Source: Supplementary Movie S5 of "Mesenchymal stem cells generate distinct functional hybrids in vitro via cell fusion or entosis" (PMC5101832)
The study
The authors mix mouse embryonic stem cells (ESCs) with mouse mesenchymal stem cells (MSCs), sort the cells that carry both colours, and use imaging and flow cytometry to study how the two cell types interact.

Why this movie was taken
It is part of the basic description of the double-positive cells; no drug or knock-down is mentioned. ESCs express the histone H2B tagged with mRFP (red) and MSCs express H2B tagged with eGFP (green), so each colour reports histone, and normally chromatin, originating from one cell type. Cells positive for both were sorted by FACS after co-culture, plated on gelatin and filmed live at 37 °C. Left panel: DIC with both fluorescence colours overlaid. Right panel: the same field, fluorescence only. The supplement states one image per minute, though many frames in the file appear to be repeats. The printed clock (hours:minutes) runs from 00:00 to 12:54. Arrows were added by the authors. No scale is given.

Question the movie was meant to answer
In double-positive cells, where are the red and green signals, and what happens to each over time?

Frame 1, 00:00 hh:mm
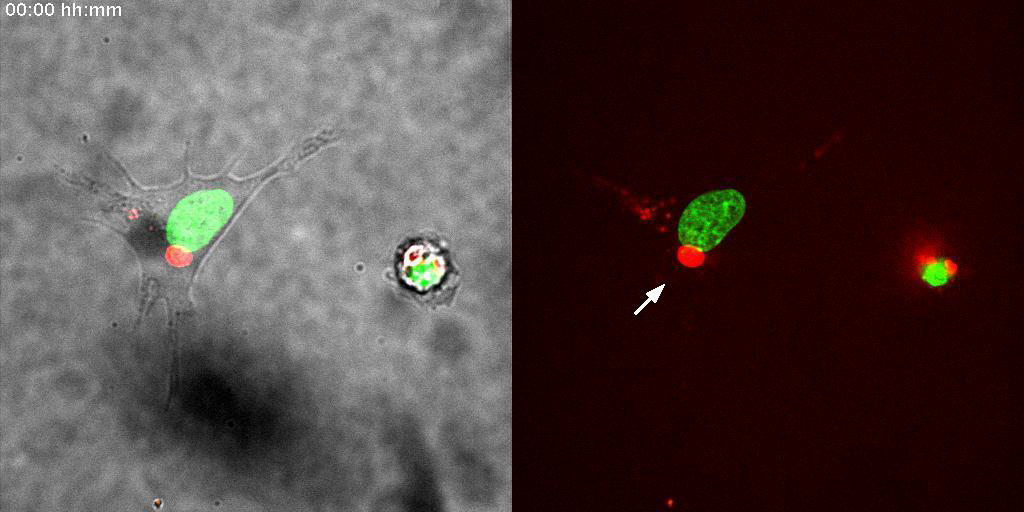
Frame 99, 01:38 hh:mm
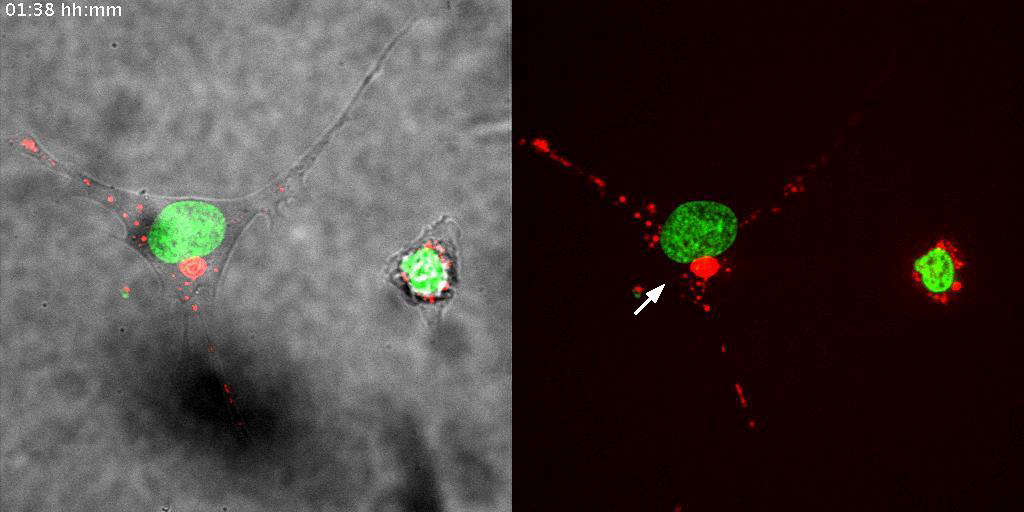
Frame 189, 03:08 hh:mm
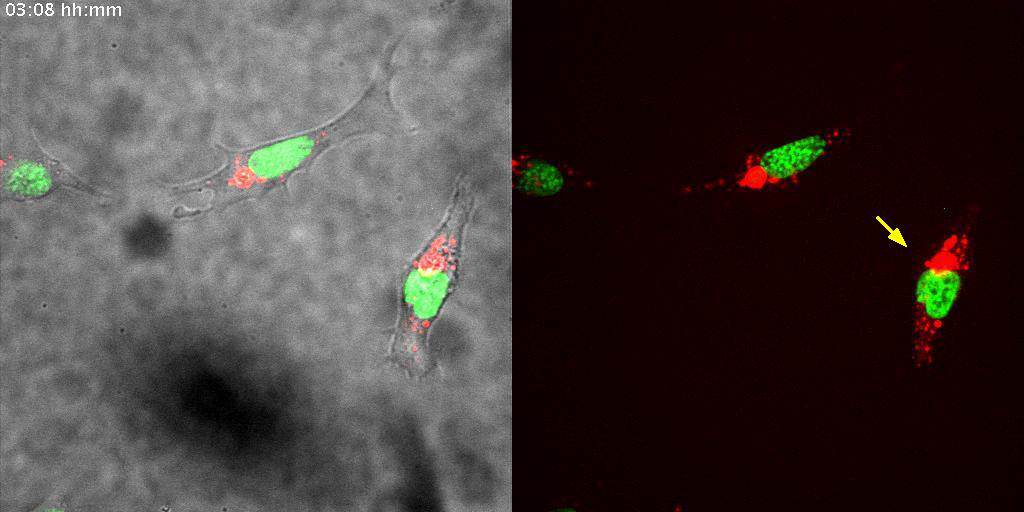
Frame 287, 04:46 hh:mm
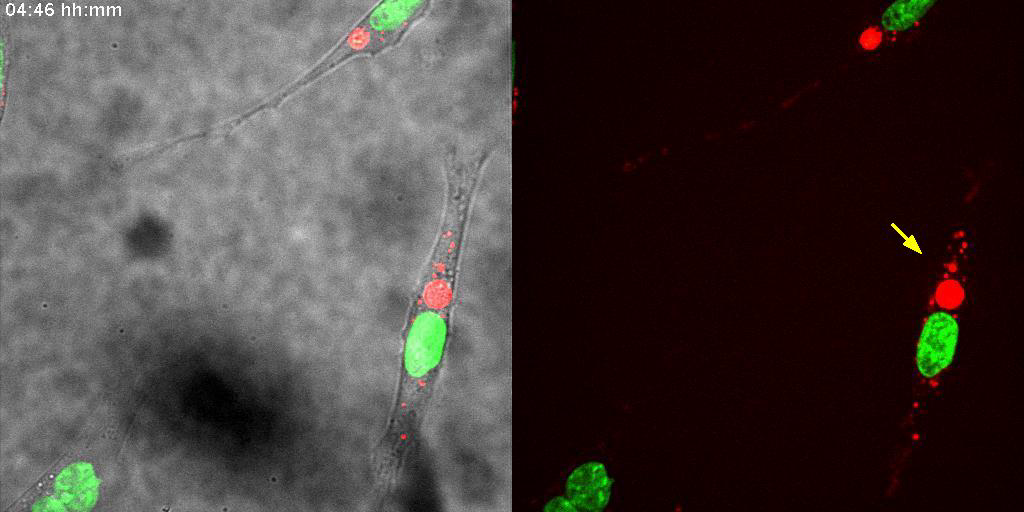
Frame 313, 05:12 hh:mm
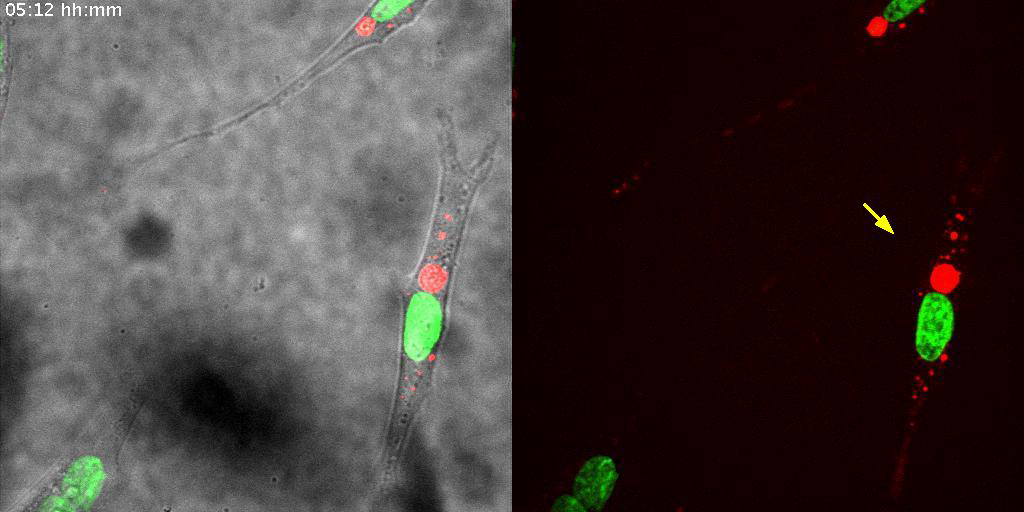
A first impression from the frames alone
ESC-derived H2B-mRFP body passes through an MSC mitosis as inert cargo and goes whole to one daughter. Seen: the mRFP body stays compact beside the H2B-eGFP chromatin while that chromatin condenses (01:50), forms a plate (02:12) and separates. One daughter keeps the large body and both receive puncta. Established: mitotic cytoplasm normally breaks down accessible nuclear envelopes and condenses their chromatin. Inference: the ESC chromatin was shielded by a membrane or already pyknotic, which argues against a fused nucleus. It also means double positivity can be lost by unequal partition in one division, so flow cytometry could mistake dilution for degradation. A single division is shown.

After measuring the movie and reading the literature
Swallowed stem-cell remnant goes to one daughter cell
In the one division filmed, a mesenchymal stem cell holding the red remains of an embryonic stem cell kept the main red lump apart from its own chromosomes and passed it to one daughter, while small red specks went to both.

First, what could not be tested: no z-stack, membrane, lysosome, nuclear-envelope or H3-pS10 label exists here, and the count is one division. The mechanism is therefore inference.

The event itself is real. A mesenchymal stem cell with a compact red body and many red specks rounds up, condenses its green chromosomes, forms a plate and divides. The body stays one lump beside the plate and reappears in one daughter at about its earlier size (535-595 pixels before, 518-553 after). The dip between is loss of focus. Anaphase is also out of focus; the furrow and two new nuclei show that it happened.

The paper's fused cells give a contrast. In S10 and S11 both genomes enter mitosis and daughters carry both colours. With one code, 2-4% of red pixels overlap the S5 plate, against 73-91% in S10 mitosis. Three results weaken this. S10 overlap was already 72% in one frame before the plate, since fused nuclei exchange histone. S5 overlap was 7-9% in some earlier frames. Red over the S5 plate also sits slightly above its surroundings. Glow and video compression can explain that, but a trace of red there is not excluded.

Inheritance was unequal, not total. The body daughter holds 68-76% of displayed red and its sister 24-32%; the sister gets about half or more of the specks. Clipping and the field edge make these numbers rough. The sister stays red, so this division speaks against loss of double positivity in one step. The paper's flow cytometry is done at 6 h and does not time degradation.

The best account, about 80%, is an ESC remnant inside a host vacuole, shut off from mitotic cytoplasm. The authors' legend calls this late degradation, and their TEM shows an ESC in a vacuole in another cell. A free dead nucleus or a DNA-free aggregate would look alike. One compartment must go to one side, so chance is enough.

The text says entotic hybrids never share genomes and Fig 3c implies that hosts proliferate, but I found no description of this division or its cargo. Figs 1 and 4 and other supplementary pages were not viewed. Macrophage cargo in a single phagosome is already known to go whole to one daughter, and dividing hosts of engulfed cells have been filmed. What remains new is one example in a new cell pair.

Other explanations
1. Pyknotic ESC nucleus free in host cytoplasm, not responding to mitotic cytoplasm: about 12%. For: would look the same here. Against: no clear histone exchange, lysosome-like puncta.
2. mRFP-only lysosomal aggregate without ESC chromatin: about 7%. For: mRFP may survive in lysosomes and DNA was not stained. Against: only the body's large size and single, compact shape, which is weak.
3. Cell or debris above or below the MSC: under 1%. It follows the cell through rounding, furrowing and migration.
4. Live ESC or fused nucleus sharing mitosis: under 1%; 0 of 1 body condensed or joined the plate.
Separate claim that double positivity is lost by one unequal division: the count speaks against it (0 of 1 division); the daughter without the body kept 24-32% of displayed red. FACS thresholds were not tested.

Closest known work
Nearest: PMC2535564 (opened, passages), macrophage-like cells dividing with yeast or beads; cargo in a single phagosome goes all-or-none to one daughter, separate particles by chance. Same: one compartment to one daughter. Left as new: only the cargo and host (ESC remnant in an MSC), with body and puncta followed together in 1 division.
PMC6076230 (opened, passages): filmed normal and aberrant divisions of cancer cells holding engulfed cells; differs in live cargo and focus on genome damage. PMC9816111 (opened, passages): inner cells persist through mitosis in 57% of cell-in-cell cases in mutant cortex. PMC5505699 (opened, passages): host multinucleation after entosis. PMC9102690 (opened, passages): entosis review. Krajcovic 2011 and 2013 were not opened; known only from citations there.

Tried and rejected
Red mixing into the plate: little or none; same test detects S10, though faint red is not excluded. Body shrinking or splitting in mitosis: dip at 153-157 is defocus, recovered by 161. Repeats or splices: none among kept frames. Total loss of red in one daughter: rejected. Conservation of total red across mitosis: not testable (out of plane, clipped). Other host divisions with cargo: none in sampled frames of S3, S4, S6. PMC6072706 was a wrong id.

